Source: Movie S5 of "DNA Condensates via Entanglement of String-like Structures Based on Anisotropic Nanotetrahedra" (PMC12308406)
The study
The authors build condensates from synthetic DNA in vitro, with no cells. The building block is a tetrahedron-shaped DNA nanostructure (Tetra-motif) with two long and two short sticky ends. L-linkers join the long ends and S-linkers join the short ends; joints can be sealed with DNA ligase. They compare the physical properties of the resulting condensates.

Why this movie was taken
It shows condensate particles carried by spontaneous capillary flow through an open, hydrophilised PDMS microchannel with hydrodynamic traps designed for 10 µm particles. If S5, the sample is Tetra-motif + L-linker with ligation and no S-linker; if S6, S-linker is also present. Greyscale confocal fluorescence, 473 nm excitation; bright signal is presumably the FAM-labelled DNA. One close-up view, without side-by-side panels. Typical flow is about 5 mm/s. Frame interval is not stated; the white scale bar is unlabelled (50 µm in the matching figure).

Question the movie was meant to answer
How do condensate particles behave when the flow brings them to the narrow section of a trap?

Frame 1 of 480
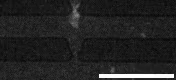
Synthetic DNA condensates are being pushed by capillary flow through a PDMS channel with side traps, with no cells involved. Each condensate is a network of tetrahedral DNA motifs held together by base-paired sticky ends. Ligated joints are covalent and cannot let go, while unligated pairings can break and re-form. If this is the L-linker-only sample, ligation should build long chains through each motif's two long ends, with probably only weaker contacts between chains. The trap tests what that architecture does under load: flow through its tapering passage draws a particle in, and at the narrow section the particle must lodge, stretch through or break, depending on its stiffness and how fast its bonds rearrange.

The test seems already under way at the upper wall. DNA-rich material, presumably FAM-labelled, spans a gap there and extends into the middle channel, pinched to a few micrometres before widening again, if the bar is 50 µm. That shape suggests a soft condensate deformed by the passage, though several small particles stuck together could look similar. The lower trap holds no large condensate, only faint signal. Small specks in the middle and lower channels may be small condensates or fragments. One frame cannot show whether the DNA mass is moving or jammed.

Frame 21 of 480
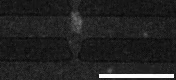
The condensate is coming through the upper constriction in one piece, which answers the jam-or-move question: it deforms and passes. Its tail, which at first ran back up through the neck, has been drawn down until its rear end sits just inside the exit. The front advanced only about 3 µm if the bar is 50 µm, while the rear moved at least twice as far, so the DNA mass shortened and lost its hourglass waist. Probably the flow pushes the rear into the wider channel while the network relaxes, elastically or by sticky-end bonds re-forming. With no fragment visibly shed, a cohesive soft body now looks likelier than a loose cluster, though its uneven outline suggests incomplete rounding.

Small specks drift slowly in opposite directions in the two neighbouring channels, as expected if the channel is a serpentine. Such slow drift may reflect sluggish flow or wall contact. The lower trap remains open ahead.

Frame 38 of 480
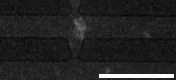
The condensate has cleared the upper constriction and is crossing the middle channel as one body, with its leading end now at the mouth of the next trap. It moved steadily, both ends advancing about 3–4 µm if the bar is 50 µm, so this stage is mostly transport rather than new stretching. It also shifted about 2 µm sideways, the same direction as the nearby speck, which suggests the cross-flow along the channel is competing with suction into the trap. Its tip has therefore arrived near one shoulder rather than centred.

Freed from the neck, the condensate has not rounded up: it is still roughly twice as long as wide, uneven and patchy inside. The shortening seen earlier has thus not continued. A fast-relaxing liquid droplet should become round, so the network probably rearranges slowly, as ligated chains might, although flow could also hold it elongated. No clear DNA tail remains in the neck.

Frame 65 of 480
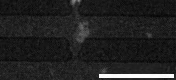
The condensate has slowed almost to a halt at the mouth of the second trap, and the liquid has slowed with it. Both ends advanced only about 2–3 µm (if the bar is 50 µm), mostly early. From about frame 50, specks in the two neighbouring channels also drift more slowly than before, at roughly a third of the earlier speed in the middle channel and about 60% in the lower one. The stall is therefore at least partly a drop in driving flow. Wall contact may add to it, since the leading edge now rests along one sloping shoulder instead of entering the taper, but adhesion is not shown.

While stalled, the DNA mass stays elongated, and its denser lobe and the notch at its rear remain recognisable. That persistence strengthens the case for slow internal rearrangement: a fluid droplet should smooth out such features. The material still yields enough to follow the wall.

A second DNA-rich mass comes into view in the upper trap soon after the slowdown and collects above its neck. It was probably already upstream of the imaged area, so a partial plug of the upper trap, or of this one, could have raised the resistance and slowed both channels. The order of appearance cannot settle which came first.

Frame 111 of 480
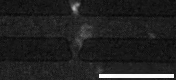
The first condensate is now creeping over the shoulder of the second trap, so the earlier stall was a pause rather than a jam. Its leading lobe has advanced about 3 µm down the taper along the wall (if the bar is 50 µm), while its rear lobe has shifted about 2 µm along the channel, as far as the nearby speck. Trap suction and channel cross-flow probably pull on opposite ends, with the corner as pivot. The body has lengthened by only about a tenth and narrowed at the bend without visibly splitting. The creep was slow because the liquid was slow: specks in both channels kept their reduced pace until about frame 108, then began to speed up. How slowly the network itself yields cannot be read from this interval alone. The condensate has also dimmed slightly, from bleaching, thinning or leaving focus.

The second condensate works its way into the upper neck, its front moving several micrometres and narrowing to fit while its rear stays broad and forked. It too gathers pace at the end, with the specks. It remains brighter, so it may be denser or better focused.

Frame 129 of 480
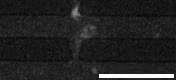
A surge of flow draws the first condensate out in two directions. Between about frames 110 and 118, specks in both neighbouring channels sped up several-fold and then kept moving at more than twice their earlier pace, and both condensates jumped forward at the same time. Most of the first condensate's stretching falls in this surge, when it lengthened by about a fifth. Its faint leading strand has slid about 6 µm down the wall to just short of the outlet of the second trap (if the bar is 50 µm), leaving a brighter clump in the upper taper, while its rear lobe has shifted only about 2 µm along the channel. The nearby speck moved about 3 µm, so the strand or the wall probably holds the lobe back.

The DNA over the shoulder has become thin and dim, though still brighter than the bare opposite shoulder. Stretching like this suggests chains sliding past one another as weaker contacts give way, with ligated joints perhaps delaying rupture. The lobe stays patchy and angular, again arguing against rapid liquid-like rounding.

The second condensate has advanced about 4 µm, and its front is now emerging from the upper neck. The front widens into the open channel while the rear narrows to a tail inside the neck. It repeats the first condensate's squeeze-through without jamming.

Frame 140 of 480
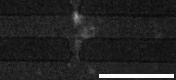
The first condensate's rear lobe has been pinned against the shoulder of the second trap, while DNA-rich material still lines the taper down to the outlet. The lobe has stopped drifting along the channel and only settled about 1 µm toward the wall (if the bar is 50 µm), yet the nearby speck moved another 1–2 µm, so flow is still pushing on it. A strand still attached in the trap, wall adhesion, or both probably hold it. The DNA over the shoulder is dim and flickers, but stays brighter than the bare opposite shoulder, so a break is not shown.

The wisp just past the outlet is a separate small particle, not the strand's tip: it went down the taper ahead of the strand, along the opposite wall, and is now drifting off along the lower channel. A particle this small passes the narrow section freely, so the trap is not blocked.

The second condensate kept advancing, by about 3 µm. Most of its dense body has left the upper neck, flaring downstream, while faint DNA signal still trails behind it. The pinned lobe now lies only about 2–3 µm ahead, but contact or fusion is not evident.

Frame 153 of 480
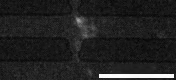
The second condensate has caught up with the pinned lobe, and the two now touch, or at least overlap in this view. The incoming condensate's dense core has left the upper neck, advancing 2–3 µm and drifting 1–2 µm along the channel (if the bar is 50 µm), and late in the interval the dim gap ahead of it filled with DNA signal. The lobe moved only about 1 µm, so the gap closed mainly from behind, with the stalled lobe acting as an obstacle. Free sticky ends could now pair across the contact, but the bright core and patchy lobe remain distinct, so this is contact rather than demonstrated fusion.

DNA still lines the taper below and its main clump has hardly moved, although a passing speck drifted about 2 µm. A loose fragment should have been flushed out, as the small particle that left the outlet was: it keeps drifting along the lower channel. The clump is therefore probably tethered to the lobe, stuck to the wall, or both. The thinned DNA at the corner is too close to the resolution limit to decide.

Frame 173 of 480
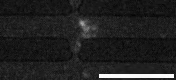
The second condensate has run up against the pinned lobe and stalled, turning a moving particle into a small pile-up at the shoulder of the second trap. Its bright core advanced about 2–3 µm early in the interval (if the bar is 50 µm), then barely moved. The lobe's far edge held its place, so the pair shortened. Flow has not stopped: specks in the middle and lower channels still drift about 1–2 µm in opposite directions. The obstacle is therefore probably the anchored lobe itself, and the second condensate is compressed against it.

The core, the material ahead of it and the patchy lobe remain distinguishable. Sticky-end pairing may hold the contact, but the DNA networks have not mixed as fluid droplets would.

DNA in the taper persists as a short clump that moved at most 1 µm, with only faint signal to the lobe. Wall adhesion could hold it without a tether. The second condensate's tail has largely left the upper neck, though DNA remains above it.

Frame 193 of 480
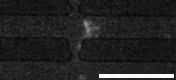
The pile-up is yielding to the flow along the channel while its base stays held at the shoulder of the second trap, so the stall was temporary. The second condensate's bright upper end has swung about 3 µm downstream (if the bar is 50 µm), roughly as far as the nearby speck, whereas the DNA at the wall has barely shifted. The pair therefore leans and shears about its foothold instead of sliding away whole.

The compact core has spread into a ridge reaching almost to the wall, and the far side, patchy before, now extends a prong downstream. Its boundary with the older lobe is harder to see, which could mean sticky-end bonding, compression or simple overlap. The branched outline still argues against rapid, surface-tension-driven rounding.

DNA in the taper has narrowed against the wall but advanced less than 1 µm. A faint strip now seems to link it to the shoulder, which modestly favours a surviving tether, although wall adhesion remains possible.

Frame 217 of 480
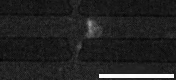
The pile-up keeps pivoting about its foothold at the shoulder of the second trap, as channel flow tilts a body whose base is still held. The upper end of the bright ridge has moved another 2–3 µm downstream (if the bar is 50 µm), leaving it nearly upright, while its base and far edge shifted only about 1 µm. This slow shear without visible tearing suggests that the two condensates now carry load together. Bonding across their contact would explain that, but so would simple compression.

The downstream prong has merged into a fuller, curved outline, perhaps because the flow folded it back or the network partly relaxed. The bright ridge remains distinct from the dim, patchy side, so shape has become more compact without evident mixing.

DNA in the taper barely moved despite drifting specks nearby, and it extends as a faint strand toward the outlet. Its link to the shoulder was clearer midway but is faint again, so anchoring by tether or wall adhesion remains unresolved.

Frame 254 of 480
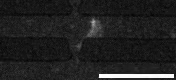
The pile-up is now leaning past upright, and its lower end is drawn toward the trap like a body pulling on an anchor. The top of the bright ridge moved steadily about 3 µm downstream (if the bar is 50 µm), close to the 2 µm drift of a speck further along the channel, while its foot at the shoulder hardly shifted. The trailing side has become a slope that tapers toward the corner, where a faint DNA strand now recurs between the foot and the clump in the taper. This makes a surviving tether more likely, with wall friction probably sharing the load.

The far edge has not advanced, so the dimmer DNA is being squeezed or overlapped by the ridge. The network yields slowly without visible tearing or rounding, as expected if some contacts slip while ligated joints hold.

The clump itself has not moved along the taper, but it has broadened and gained a side spur, either loosened network or a small captured fragment.

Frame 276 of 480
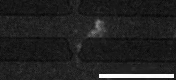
The pile-up is still tilting over its foothold at the shoulder of the second trap, but its far side has now begun to give way. The top of the ridge moved about 3 µm downstream and settled about 1 µm toward the wall (if the bar is 50 µm). The far edge, stationary before, advanced about 2 µm, while the foot barely moved. The body is therefore stretching away from its anchor rather than only compressing the dimmer DNA ahead of it.

The straight ridge has become bent and patchier, with its brightest tip fading and a denser patch near the foot. The network probably yields locally through slipping contacts while ligated chains keep it together, although a change in focus could also alter its brightness.

The clump in the taper has crept at most 1 µm, and its side spur did not persist, which weakens the captured-fragment reading. The strand to the foot reappears intermittently, so a surviving tether remains likely but unproven.

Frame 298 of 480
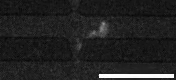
The pile-up is separating into a compact main lobe and a thinner foot, as flow pulls the bulk away from material still held near the shoulder of the second trap. The bright tip moved steadily about 3 µm downstream and settled 1–2 µm toward the wall (if the bar is 50 µm), and the far edge advanced about 2 µm, while the foot's trailing end barely moved. A notch between lobe and foot has deepened, most clearly at the end, so strain is probably concentrating where few chains carry the load. The dip keeps about half the brightness of its neighbours, so this is thinning, not a break.

The main lobe is more compact, consistent with the network folding or partly recoiling, but it stays angular and patchy.

The clump in the taper has not moved toward the outlet. Its link to the foot flickers but on average stays brighter than the bare opposite shoulder, so a strand or a film of DNA still runs over the corner. Meanwhile a tiny particle that left the upper neck earlier has crossed the middle channel and is entering the second taper, which probably makes the DNA there look more spread. It follows the central flow into the trap instead of the channel, so suction persists beside the anchored DNA.

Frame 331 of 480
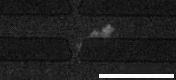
The main lobe is rolling over toward the wall and downstream, but it has not broken from the foot, so the separation suggested last time has not gone to completion. Its tip moved steadily about 3–4 µm downstream and settled 1–2 µm toward the wall (if the bar is 50 µm), and its far edge advanced about 3 µm. Its base followed by only about 2 µm and the foot by about 1 µm. Channel flow is probably tipping the lobe about its contact with the wall and the neighbouring foot.

The notch persists at much the same depth, so the network is still carrying load across this thin region. A faint strand still runs from the foot over the shoulder to the almost stationary clump in the taper. It could be a surviving tether or a film on the wall, and wall adhesion probably shares the load. The lobe is more evenly bright but still angular, so rounding remains slow.

The tiny particle that entered the taper has slipped past the clump and is nearing the outlet. It is briefly hard to tell from the clump as it passes, but its path is continuous before and after. The narrow section therefore stays open to small particles, and liquid keeps flowing past DNA that does not move, which confirms that the clump is held.

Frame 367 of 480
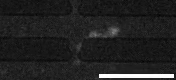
The pile-up is now being drawn into a dumbbell: channel flow carries the main lobe away while the foot stays fixed beside the shoulder of the second trap. The lobe's far edge moved fairly steadily, about 3–4 µm downstream, and its top settled 1–2 µm toward the wall (if the bar is 50 µm), whereas the foot did not advance. The body has therefore lengthened by roughly a quarter, so stretching now outweighs the rolling I described last time.

Most of the extension is in the DNA between the lobes, which has become a longer, lower and dimmer band along the wall but remains visible. Chains there are probably sliding as weaker contacts slip, while ligated joints and wall adhesion delay rupture. Neither end is rounding, and the lobe has not recoiled toward the foot.

The clump in the taper has hardly moved. The compact patch at the outlet late on is the tiny particle emerging from the trap: its track runs on from the taper, so it is not the strand's tip. It has passed the narrow section while the clump stayed behind, which again points to wall adhesion or a tether. The link over the shoulder is now only marginally brighter than bare wall, so it does not show which.

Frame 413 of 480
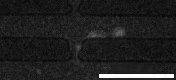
The dumbbell is coming apart: channel flow is carrying the main lobe away from the foot at the second trap's shoulder. Over about 10 frames in the first half of the interval, the DNA band between them dropped to about a quarter of the foot's brightness. It then held as a faint, thin bridge and reached background only around the end, leaving an apparent gap of up to about 4 µm (if the bar is 50 µm). A strand below detection could still remain.

Failure probably occurred where stretching had left few load-bearing chains, through slipping contacts or broken pairing. The lobe advanced 3–4 µm overall without visibly surging as the band dimmed, so its motion still seems to be set by wall drag and a flow that was slow here, as the specks also show. It is somewhat more compact, as expected if tension eased, but still patchy.

The foot crept about 1 µm back toward the trap, mostly as the band failed, consistent with weak recoil or with pull from a surviving tether. The taper clump stayed put and trails a faint strand toward the outlet. The tiny particle that had paused at the outlet has drifted off along the lower channel, so it was not held there.

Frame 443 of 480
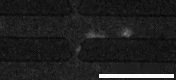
The main lobe first hung almost in place, then was carried off by a surge of channel flow, completing its separation from the foot at the second trap's shoulder. For roughly the first half of the interval it barely advanced (under 1 µm if the bar is 50 µm). It then moved about 4–5 µm downstream, widening the gap to about 10 µm. A speck in the lower channel was also slow until about frame 425 and then moved roughly three to four times faster, so the stop-and-go motion mainly follows the flow, or uneven frame timing. Wall adhesion or a strand too thin to detect may have helped to hold the lobe, but its release need not mean that contacts suddenly let go.

A dim skirt of DNA trailed the lobe as it left, then largely disappeared, when the rear moved farther than the front. This may reflect recoil of stretched network, although the skirt could have left focus. The lobe is now more compact and its core brighter, but not smoothly round.

The same surge shifted the taper clump about 1 µm toward the outlet, its first clear step in a long time. The foot stayed on the wall, its trailing end moving back by about 1 µm. Both pieces are thus held but not rigidly fixed, as expected for soft DNA on a sticky wall, a tether under tension, or both.

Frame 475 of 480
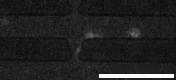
The freed main lobe is now simply being carried along the channel, no longer held by the foot. It moved about 5 µm downstream without a pause, widening the gap to roughly 15 µm (if the bar is 50 µm), but its speed roughly halved late in the interval as specks slowed too. A faint speck upstream drifted about 2–3 µm the same way, so the lobe is no longer lagging the flow, although it still travels close to the wall.

The lobe stayed compact and blunt-ended, as an unloaded network might, but patchy. A dim fringe recurs on its trailing side, so the skirt I described had probably not fully recoiled.

The foot is creeping the other way: its centre has slipped 1–1.5 µm back toward the trap. At the end a line of DNA along the wall over the shoulder brightens well above the bare opposite side. Freed from the lobe's pull, the foot is probably being drawn back over the corner by trap suction, so a connection to the taper clump now looks more likely than adhesion alone.

Overall, these condensates deformed through the upper constriction, but at the second trap nearly half of the remaining DNA signal stayed on the shoulder while the rest stretched, separated and bypassed it. That suggests soft, cohesive, slowly yielding networks; the movie cannot identify which bonds gave way.

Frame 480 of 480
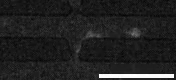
The system ends much as it stood: the freed lobe is still drifting off along the wall, while the foot and the DNA in the taper stay behind. The lobe moved only about 0.5 µm (if the bar is 50 µm), in keeping with its recent slowing, and it remains patchy rather than smoothly round.

The line of DNA along the wall over the shoulder, from foot to taper clump, persists in several successive frames. A strand joining the two looks likely, although a thin DNA film left on the wall, or a small focus change, could give the same appearance. Either way, wall adhesion probably shares the load, since neither piece moved in these few frames.

The trap therefore ends holding adherent DNA rather than an intact particle. The part left behind is not a trace: the foot is about as bright in total as the lobe that escaped. The pair was thus split roughly in half by slow stretching, consistent with a soft network, but which bonds yielded remains unknown.

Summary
Tetrahedral DNA motifs joined by sticky ends and ligated linkers form soft condensates, which capillary flow pushes through narrowing traps. No cells are involved, and times are frame numbers because the interval is unknown. The first condensate narrowed through the upper constriction and cleared it by frame 38, then stalled on the shoulder of the second trap (from about frame 50) as the liquid itself slowed in both neighbouring channels. A flow surge at about frames 110–118 drew it out: a strand slid toward the outlet while the rear lobe stayed outside. A second condensate squeezed through the upper neck and touched the pinned lobe by about frame 153. The pile-up tilted and sheared over its foothold (173–331), then stretched into a dumbbell (367). The bridge thinned and dropped to background by about frames 413–418, and another flow surge carried the main lobe off (about 428–460). Nearly half of the remaining DNA signal stayed on the shoulder, with more in the taper. Slow yielding with little rounding suggests a cohesive, slowly rearranging network held by wall adhesion, a tether, or both.

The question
The movie answers this partly. At the upper constriction, two condensates deform and pass without lasting jams (frames 1–38 and 111–153). At the second trap, a leading strand stretches through the taper toward the outlet (111–129), but most of the material catches on the shoulder, stretches and splits: about half stays and half bypasses the trap (367–475). Two tiny particles pass straight through the same narrow section (one leaving at about 115–125, another entering at about 295 and leaving at about 350), so it never plugs. In this kind of trap, a particle lodged in the low-resistance passage normally diverts later ones into the longer channel (PMC9416254). A companion movie of the same device, probably the sample with S-linker, shows that outcome: compact condensates stay lodged in two traps for 600 frames while a third passes by, keeping its shape. In another, probably unligated, a condensate slips through a gap and draws out to about twice its aspect ratio. The present sample looks intermediate, but the assignments come from file order, and flow and particle size are not matched, so the cause is not shown.

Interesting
1. Touching condensates resist mixing. The bright core and patchy lobe stayed distinguishable well after contact (153–217). The later split cannot be traced to their junction, because the brightness boundary was lost first. Sticky ends may bond the surfaces faster than the chains interdiffuse; related DNA condensates are gels below a transition temperature (PMC10044877). Contact is fairly sure, bonding uncertain. Test: label the two populations with different dyes, with and without free sticky ends.

2. Wall-held DNA acts as an anchor, but not a rigid one. The foot and taper clump stayed while particles passed them. The clump stepped about 1 µm toward the outlet in the late surge, and the foot slid back toward the trap once the lobe had gone, as a line of DNA over the shoulder brightened (466–480). Retention is clear; this favours a tether, but a wall film is possible. Test: passivate the PDMS, or cut the strand with a laser or a nuclease.

3. Deformation follows the flow. The first stall, the drawing-out and the lobe's release each coincide with a change in speck speed, so pauses do not by themselves reveal bond lifetimes. Shapes nevertheless persist: lobes stayed angular, and the freed one became compact but not round (443–480). Confidence is high for the coincidence, unless frame timing is uneven, and moderate for slow relaxation. Test: drive a steady, known flow, then stop it and time rounding with and without ligation.

